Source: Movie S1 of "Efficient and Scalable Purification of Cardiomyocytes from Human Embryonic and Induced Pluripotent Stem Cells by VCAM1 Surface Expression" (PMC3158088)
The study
The authors push human embryonic and induced pluripotent stem cells (hiPSCs) towards heart muscle in a dense monolayer, and look for a cell-surface marker with which cardiomyocytes could be purified without genetic modification.

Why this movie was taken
It documents the differentiation method itself, in the culture at day 11 after induction. The cells were grown on Matrigel, covered with more Matrigel the day before induction, then given activin A for 1 day, BMP4 plus bFGF for 4 days, Dkk1 for 2 days, and afterwards medium without added cytokines. The line is most likely hiPSC 201B6, the paper's default; the caption does not name it. It is a single panel that looks like ordinary transmitted light, with no fluorescent marker described, so colours do not report any molecule. The first and last frames show different fields or positions. Magnification, scale, frame rate and real duration are not given, and no clock is printed.

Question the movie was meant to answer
What does the differentiated culture look like at day 11, and do any of its cells move, where, and in what pattern over time?

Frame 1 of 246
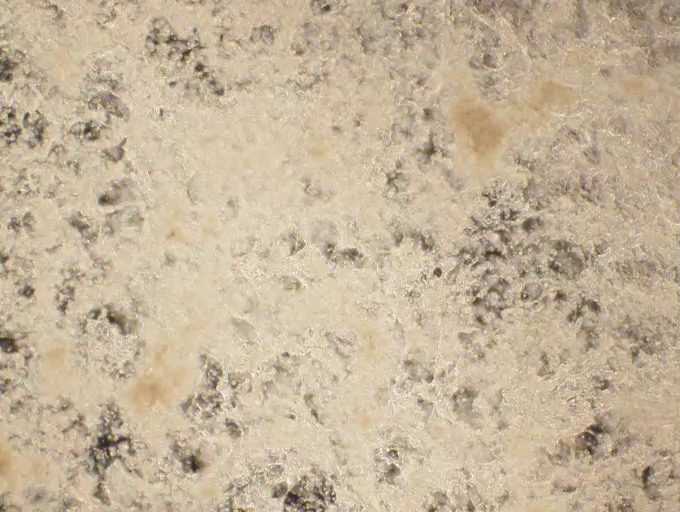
By day 11 the pluripotent cells have been steered through stages modelled on the embryo. Activin A, BMP4 and bFGF, with Matrigel above and below the sheet, push the monolayer toward mesoderm, and Dkk1 then blocks canonical Wnt signalling, which in other work favours cardiac fate. If this succeeded, some cells should have built sarcomeres and the machinery for calcium cycling. In such cardiomyocytes, a spontaneous action potential admits calcium, the sarcoplasmic reticulum releases more, and myofilaments shorten. Gap junctions pass the excitation on, so connected cells would contract together and tug on non-muscle neighbours. The movie therefore tests whether any cells contract, in what pattern, and over how large an area.

In this frame the culture is a dense, nearly continuous, uneven sheet: fine-textured, tightly packed cells stretch between scattered dark clusters, which are probably piled-up or rounded cells, some perhaps dying or dead, since thick or granular material blocks and scatters transmitted light. A few rounded outlines in the close-up could be vesicles or small cysts. The diffuse tinted patches may be thicker tissue out of focus. Without a marker, none of these structures can be called cardiac, and one still image cannot show contraction.

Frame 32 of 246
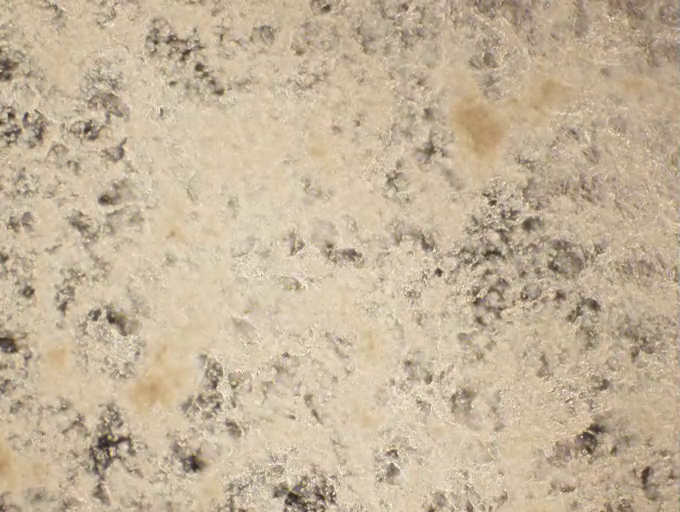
The sheet is beating. Patches of tissue shorten, draw their neighbours inward and let them go, and each patch repeats this about every 10 frames, so three cycles pass here. The ring-like cluster is drawn together near frames 6, 16 and 26, when the tissue around it loses roughly 5% of its area. The pale sheet between it and the large cluster on the opposite side follows about three frames later in each cycle. No cells visibly migrate, divide or detach.

A regular local stroke and recoil is what coupled cardiomyocytes produce: each spontaneous action potential releases calcium, sarcomeres shorten, and elastic neighbours and matrix pull the tissue back. Drift of the view cannot explain it, because neighbouring patches move in different directions and at different phases while the whole field hardly shifts. The strokes are small, less than 1% of the field width, so single frames hide them.

Nearly the whole field is displaced, but not all of it need be muscle: the large cluster itself changes area very little and is probably carried. In other work on rigid dishes, adjacent shortening and passively stretched regions occur in one monolayer (PMC9299844).

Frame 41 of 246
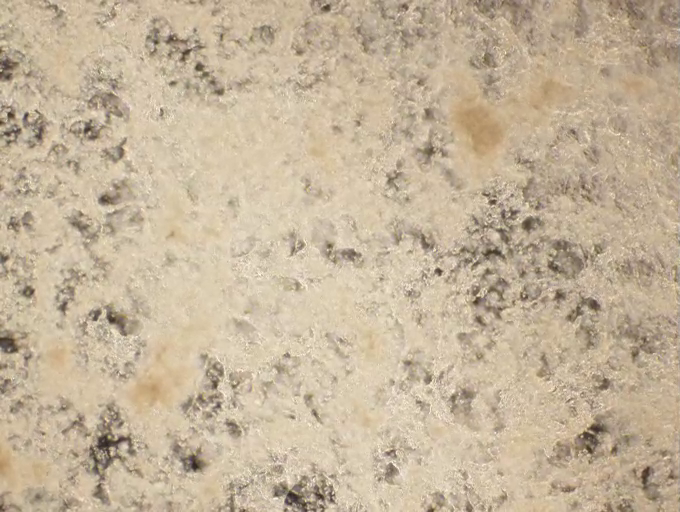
The sheet completes about one more beat, and the tissue takes its turns in order. The ring-like cluster is drawn together near frame 36 and the pale sheet beyond it near frames 37–39, while tissue on the far side of the field contracts near frame 34, out of phase with the middle. A band of shortening therefore crosses the layer instead of the whole field twitching at once. By frame 41 most landmarks are back almost where they were at frame 32, because the interval is close to one full cycle; little net displacement is not stillness.

A delay of several frames across a continuous layer is what conduction from cell to cell through gap junctions would give. Slow conduction fits young cardiomyocytes: in human embryonic stem cell-derived monolayers it was about 35 mm/s at day 18 and rose with maturation (PMC5339708). The order of contraction is only an indirect guide, however, since in hiPSC cardiomyocyte sheets mechanical contraction did not always follow the order of electrical excitation (PMC7511828). Without a scale or frame rate no speed can be given.

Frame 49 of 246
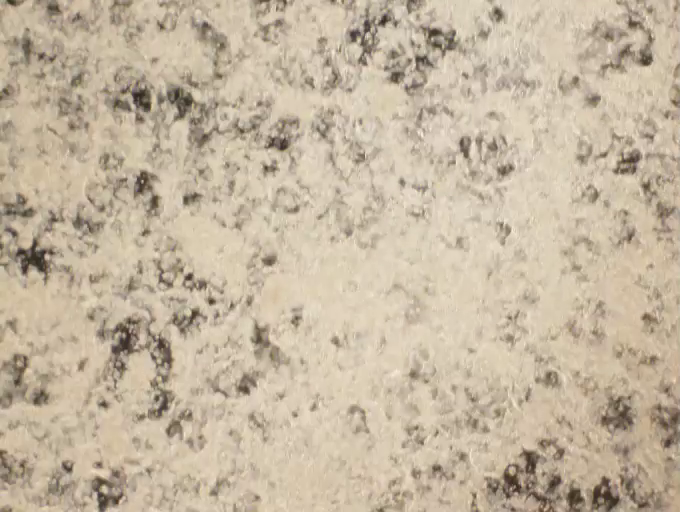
The cells did not cause this change: the whole sheet sweeps past in one direction and settles on a different part of the culture, so the dish was moved. The smear is far too large and uniform to be contraction, which should displace cells locally and then let them return. Nothing about beating can be read from this interval, and any baseline must restart here.

The new area shows that the layer stays dense and uneven well beyond the first field. Dark clusters are again spread through paler, finer-textured sheet, and several, including an arch-shaped one, resolve into packed rounded profiles. These are probably rounded or piled-up cells, perhaps with vesicles or dying cells among them. The tinted patches moved with the sheet as it left, so they belong to the specimen or dish rather than the optics; thick out-of-focus tissue remains plausible.

Such patchiness could reflect uneven survival, crowding or fate, and does not by itself identify cardiomyocytes.

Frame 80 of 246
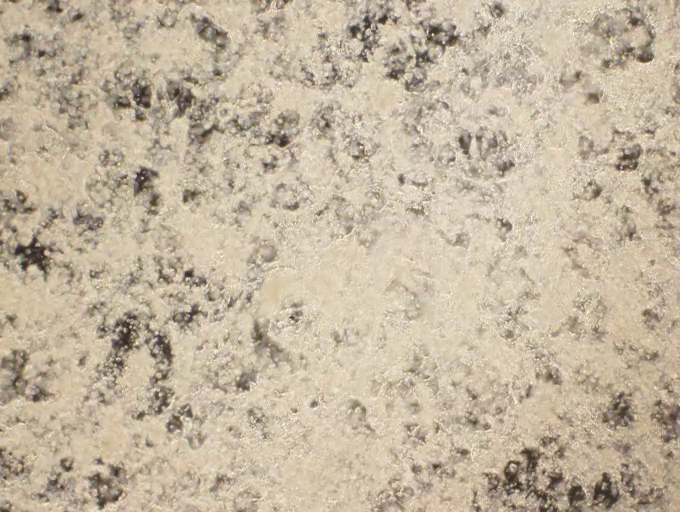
The second area beats too, with nearly the same rhythm as the first: each patch shortens and recoils about every 10 frames, and about three cycles pass once the view steadies. A band of shortening starts in the clusters above the radiating cluster (near frames 63 and 73), reaches the smooth expanse and the arch-shaped cluster about three frames later, and arrives at the opposite margin near frames 69 and 79. Crossing the field thus takes most of one cycle, so part of the layer is almost always contracting while another part relaxes.

The smooth expanse gathers inward by about 4% of its area at each pass, more than the arch or the radiating cluster. Active muscle therefore probably lies in or under this flatter sheet, with the bright-centred round bodies of the arch riding on it. They bend light strongly and are probably rounded cells, vesicles or debris.

An ordered delay that repeats each cycle suggests that excitation is conducted through a connected layer. It could come from a pacemaking region beyond the field or from a circulating wave; this view cannot tell.

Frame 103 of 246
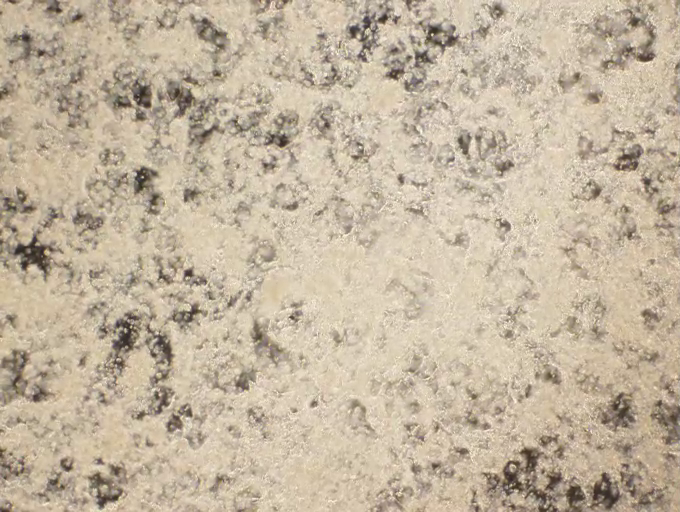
The second area keeps beating at the same interval, with two more passes of shortening in the same order. The clusters above the radiating cluster contract near frames 83 and 92, the smooth expanse and arch near 85–86 and 95–96, and the opposite margin near 89 and 99. The repeat is regular, with no dropped or extra beat, so a stable source drives this area for as long as it is seen. The pale patch beside the smooth expanse lies in tissue that is pulled at every pass.

The bright-centred round bodies in the arch travel out and back with the tissue around them without separating from it. They are therefore attached to the layer or embedded in matrix, and act as passive markers of its pull. This does not show that they themselves contract.

Strokes differ in direction from patch to patch, which is expected where shortening regions tug on less active or already relaxing neighbours in a sheet fixed to a stiff dish.

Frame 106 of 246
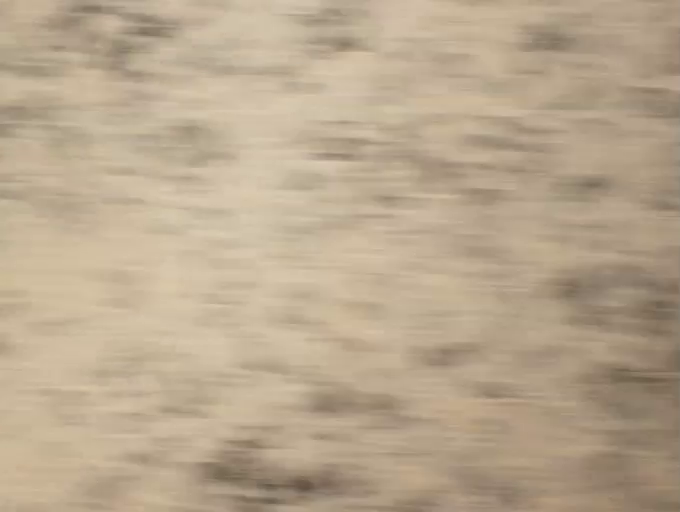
The cells did not produce this change: the dish is being moved again, and the whole sheet sweeps sideways together. The large cluster of dark rounded bodies travels with the sheet around it, and the arch-shaped and radiating clusters leave the view. Contracting cardiomyocytes instead draw nearby landmarks toward an active patch and then let them recoil. The uneven softening just before the sweep, strongest around the smooth expanse, should not be counted as a beat, because it runs straight into the stage movement and has blocky edges typical of compression.

The second area therefore leaves view while still beating in an ordered, regular way. Any stroke during the sweep itself is hidden. More dense, patchy layer is entering, including a dark cluster around a paler centre, so the unevenness continues across the culture. Whether that part shares the rhythm must be judged once the sheet is at rest.

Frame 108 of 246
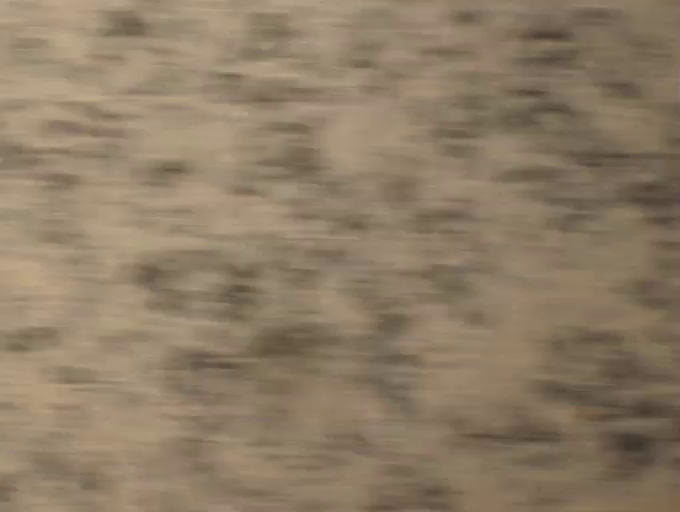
The culture is still being carried along by the moving dish, so nothing here reports what the cells themselves are doing. The dark cluster around a paler centre crosses most of the view in two frames while keeping its spacing to a smaller neighbouring clump, which is rigid transport; contracting cardiomyocytes would change such spacings locally and then restore them. Any twitch during the sweep would be hidden in the smear.

The layer now coming into view carries more closely spaced dark clusters, with smoother pale patches between them, so the cells have probably piled up or rounded more here than in the area just left. In dense differentiating monolayers such local crowding is common, and it can reflect uneven growth, survival or fate, but it does not mark cardiac cells. The overall dimming also covers the pale sheet, so uneven illumination or exposure could contribute alongside thicker tissue.

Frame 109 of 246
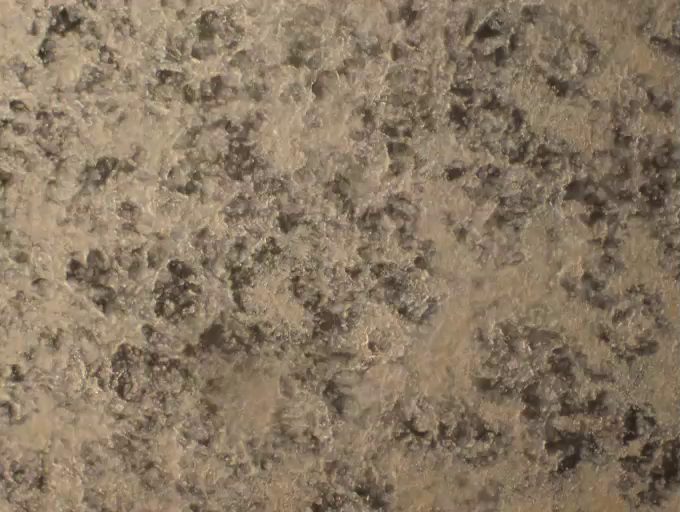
The cells now come to rest in a third area, so their organisation can be read again, but not yet their activity: the change from smear to detail is the dish stopping. Neighbouring clusters keep their spacing as they complete the short final shift, so no local contraction is evident in it.

The layer here is more crowded with dark clusters, as the smear suggested, and several resolve into packed, bright-centred round bodies like those in the earlier arch. They are probably rounded or piled-up cells, with vesicles or dying cells possibly among them. Smoother, fine-textured lanes run between them, where flatter cells may form a continuous sheet; if cardiomyocytes lie there and are coupled, they could pull whole clusters along passively. The cluster I described as having a paler centre probably consists of two separate clumps with paler sheet between them. One sharp frame gives a fresh baseline, not evidence for or against beating.

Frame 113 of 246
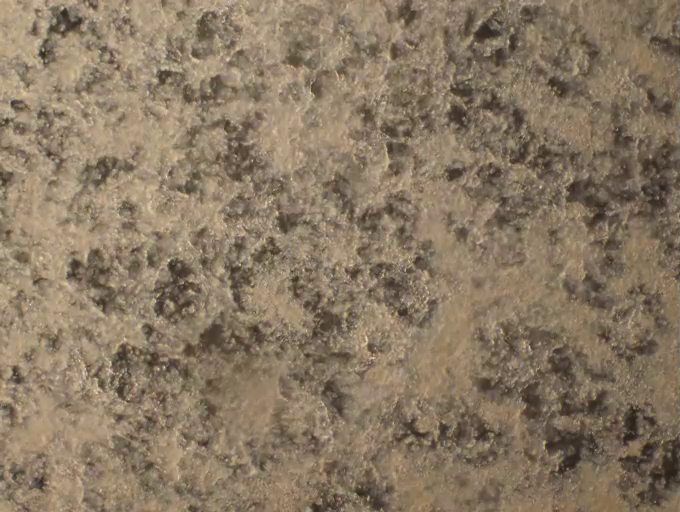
The third area is already beating as it comes to rest. Within these five frames a zone of shortening beyond the smooth lane, between it and the nearby margin, draws its surroundings inward at frames 109–111 and moves on toward the margin by 112–113. On the opposite side of the field another zone begins to gather at 112–113. One part of the layer is therefore relaxing while another starts to contract, as in the second area, and the interval covers only about half of the 10-frame cycle seen there.

Fine granules also sharpen across the clusters and the sheet, which fits the image recovering after the dish stopped. The added detail shows that much of the paler tissue is granular, probably with small rounded bodies or debris on its surface, while the smooth lanes carry fewer. These bodies move with the layer beneath them, so they serve as passive tracers of its pull.

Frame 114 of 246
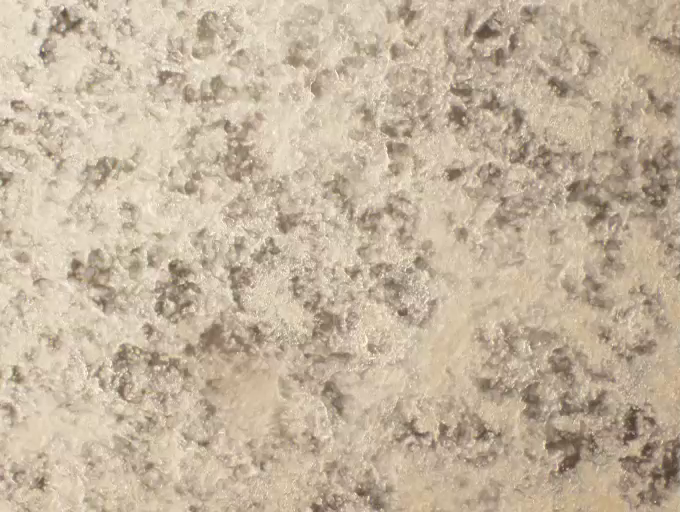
The beat continues through this single-frame step, although a much larger optical change nearly hides it. The whole culture brightens abruptly, most strongly toward one side; shortening cardiomyocytes displace their neighbours rather than lighten unconnected clusters and pale sheet at once, so a change in lamp or exposure is the likely cause. Calcium release is not a plausible alternative, because no calcium reporter is described. Beneath the brightening, tissue on the side away from the smooth lane gathers slightly inward, continuing the zone of shortening that appeared there a frame or two earlier.

The brightening supports my earlier suspicion that the dimming at frame 108 came at least partly from lighting, so the darkness of a cluster is not a reliable measure of its thickness or cell density. The clusters still stand out from the sheet, consistent with piled-up or rounded cells that scatter light. Outlines that fade on the brightest side should not be read as cells flattening or relaxing.

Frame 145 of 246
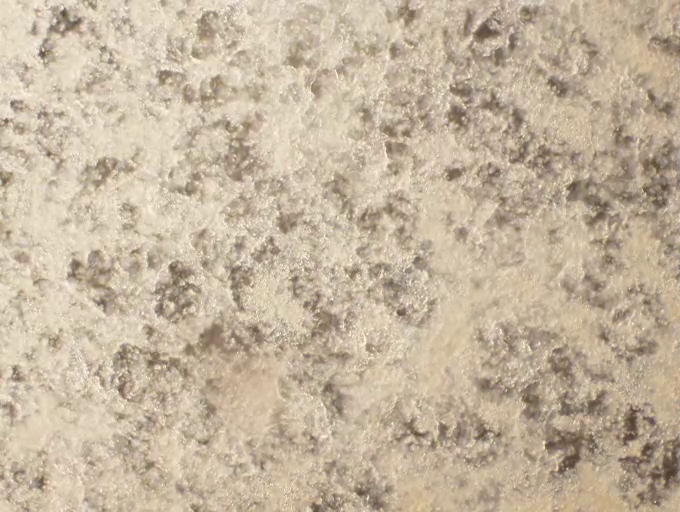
The third area beats, but its parts do not all answer every beat. On the side away from the smooth lane, patches shorten about every 10 frames (the clump facing the lane near 116, 125, 135 and 145), and fronts of shortening travel from there toward the lane. The tissue beyond the lane, toward the margin, contracts near 129 and 141 but misses a turn near 119. The dense cluster beside the lane makes only one strong stroke, near 132, when the tissue around it loses about 6% of its area. The lane is pulled back and forth between its neighbours. The corner beyond the dense cluster hardly moves.

The likeliest explanation is that excitation reaches the lane region at a regular rate but does not always cross it. Immature cells, sparse gap junctions or non-muscle cells in the way can each make conduction fail on some beats, because cells downstream are still refractory or receive too little current. Independent pacemaking beyond the lane is the alternative. The sheet is thus electrically uneven as well as uneven in appearance.

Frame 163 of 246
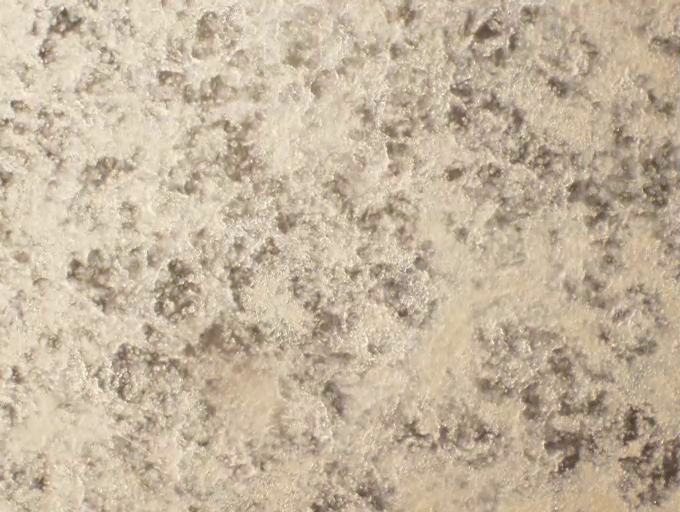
The uneven beating of the third area repeats. The clump facing the lane shortens near frames 145 and 154, and tissue beyond the lane toward the margin near 151 and 161, both at about 10-frame intervals. The dense cluster beside the lane makes its next strong stroke near 153, about 21 frames after the one near 132. It therefore answers roughly every second beat of the surrounding layer.

A two-to-one ratio is a familiar behaviour of weakly coupled or slowly recovering heart tissue: one impulse passes, the next arrives before the cells have recovered and fails, and the following one passes again. Only two strong strokes of the cluster were followed closely, so a separate slow pacemaker that happens to run at half the rate is not excluded. Either way, strokes this strong beside tissue that hardly moves show that contractile force is concentrated in patches.

The lane shows faint oblique streaks. They could be elongated cells or matrix strained along the direction of pull, but compression could also produce them, and they do not identify muscle.

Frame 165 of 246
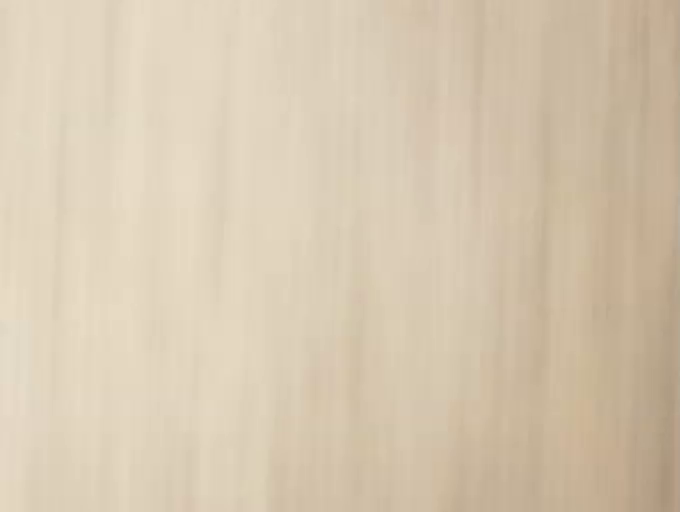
The cells did not cause this change: the dish is being moved again, and the culture blurs into parallel streaks across the whole view within a single frame. Shortening cardiomyocytes pull nearby clusters a short way and let them recoil; they could not erase every cluster and lane at once along one axis. Any twitch during the sweep is hidden.

The third area therefore leaves view while beating, with most of it on the common rhythm and the dense cluster beside the lane on about half that rate. How long that pattern would have lasted cannot be told.

One side of the view stays brighter even though the tissue beneath it is moving. This supports uneven lighting, rather than a lasting difference in cell density, as the main source of that gradient. The streaks lose contrast as the sweep continues, which could mean faster transport or a stretch of layer with fewer dark clusters; the smear cannot separate these.

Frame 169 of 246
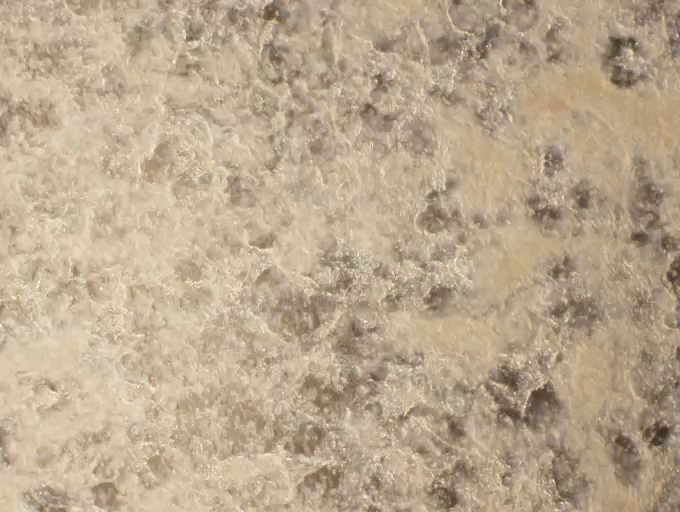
The culture comes to rest in a fourth area, so its organisation is readable again but its activity is not yet. Clusters emerge from the smear as the dish stops, then hold their spacing over the last two frames while the whole view darkens. That dimming is probably exposure settling, not cells thickening or shortening.

The layer here is less uniform than a simple sheet. On one side, rough granular material is nearly continuous. On the other, dark clusters of rounded bodies stand apart, with smooth tinted patches between them. These patches carry few granules, so flat, relatively uncovered cell layer is at least as plausible as the thick out-of-focus tissue I suggested at frame 1. Fine bright ridges border some clusters and could be folded sheet or matrix edges.

If coupled cardiomyocytes lie in the smooth patches, their pull should show as bordering clusters drawn together and released. This brief rest cannot test that.

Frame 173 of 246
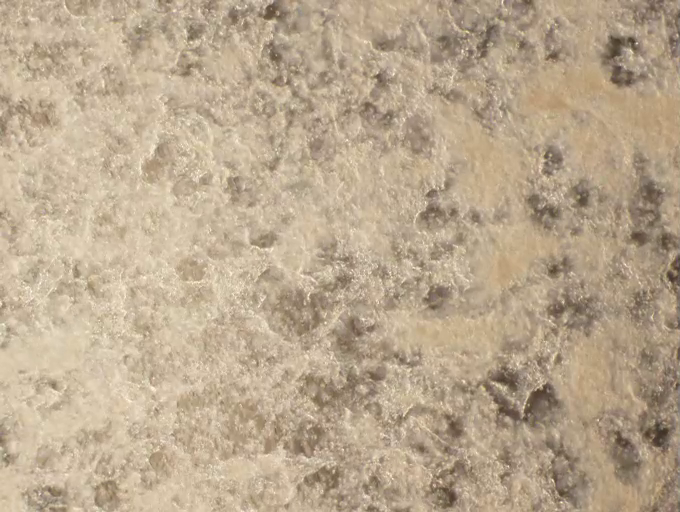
The fourth area is contracting within the first few frames of rest. In the rough layer, tissue around the rounded dark patch gathers inward near frames 172–173, and further patches toward the nearby margins start to shorten at the same time. The tissue between the smooth patches and the far margin was drawn in a few frames earlier and is now letting go. The stroke is thus staggered across the field, as in the other areas, although these five frames are too short to give a rhythm.

Granules also become crisper over the rough material, which is probably image recovery after the dish stopped. The sharpening shows that much of the rough layer carries densely packed small bodies, probably rounded cells, vesicles or debris. They are carried by contracting tissue beneath, so a rough, debris-covered surface does not mean inactive cells. The smooth patches stay comparatively featureless, which fits a flatter, less covered layer or tissue at another focal depth, and neither reading identifies muscle.

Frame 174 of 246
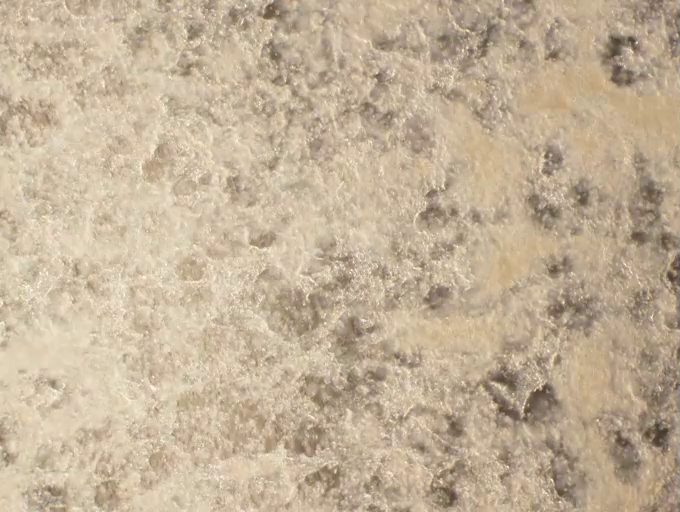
The staggered contraction carries on through this one-frame step: shortening shifts within the rough layer toward the margin on its side, while tissue near the ridge-edged dark cluster begins to be drawn in. The movement is small, as expected for a fraction of one beat. At the same moment the rough layer brightens modestly, mostly on its already paler side, and fine granules are redrawn in place. Neither of these comes from the cells.

The third area brightened in the same way shortly after the dish stopped, so the camera readjusting its exposure is now more likely than the lamp change I also allowed at frame 114.

One step cannot separate a stroke from a recoil by itself. The direction of pull here is the one expected if the rough layer is finishing a beat as the ridge and smooth patches start theirs, which would mean that the two regions contract out of phase at this moment.

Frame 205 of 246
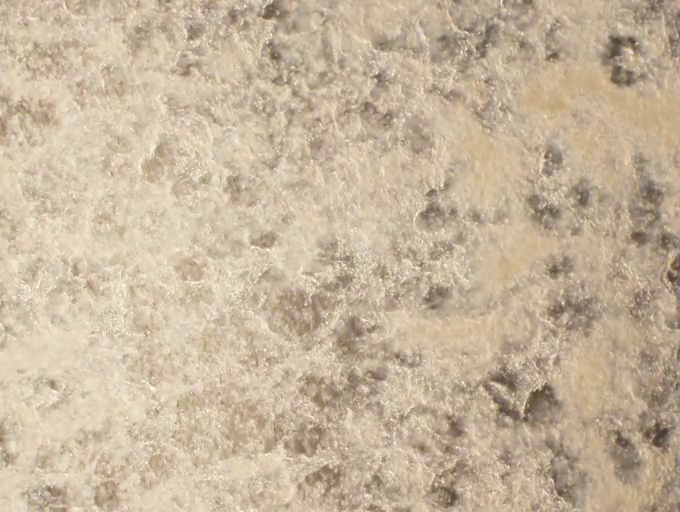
The fourth area holds two beating rhythms side by side. Around the ridge-edged dark cluster and the broad smooth patch beside it, the tissue shortens near frames 176, 187 and 196 and is contracting again by 205, about every 10 frames. In the rough layer, the tissue around the rounded patch shortens near 172–173, then 188, and again near 205–206, about every 17 frames. Near frame 188 almost the whole field contracts within a few frames; in the beat near 196 the rough layer around that patch stays at rest.

The smooth patches are part of the moving tissue: they narrow and reopen by about 3% of their area. The ridge is pulled out and back with each faster beat, as a fold or matrix edge tethered to contracting cells would be.

The slower region probably responds only when an arriving impulse finds it recovered, as in the third area. A separate slower pacemaker with weak coupling is the alternative. In the rough layer farther from the smooth patches the intervals are irregular (about 12 then 18 frames), which favours variable conduction over a simple fixed clock.

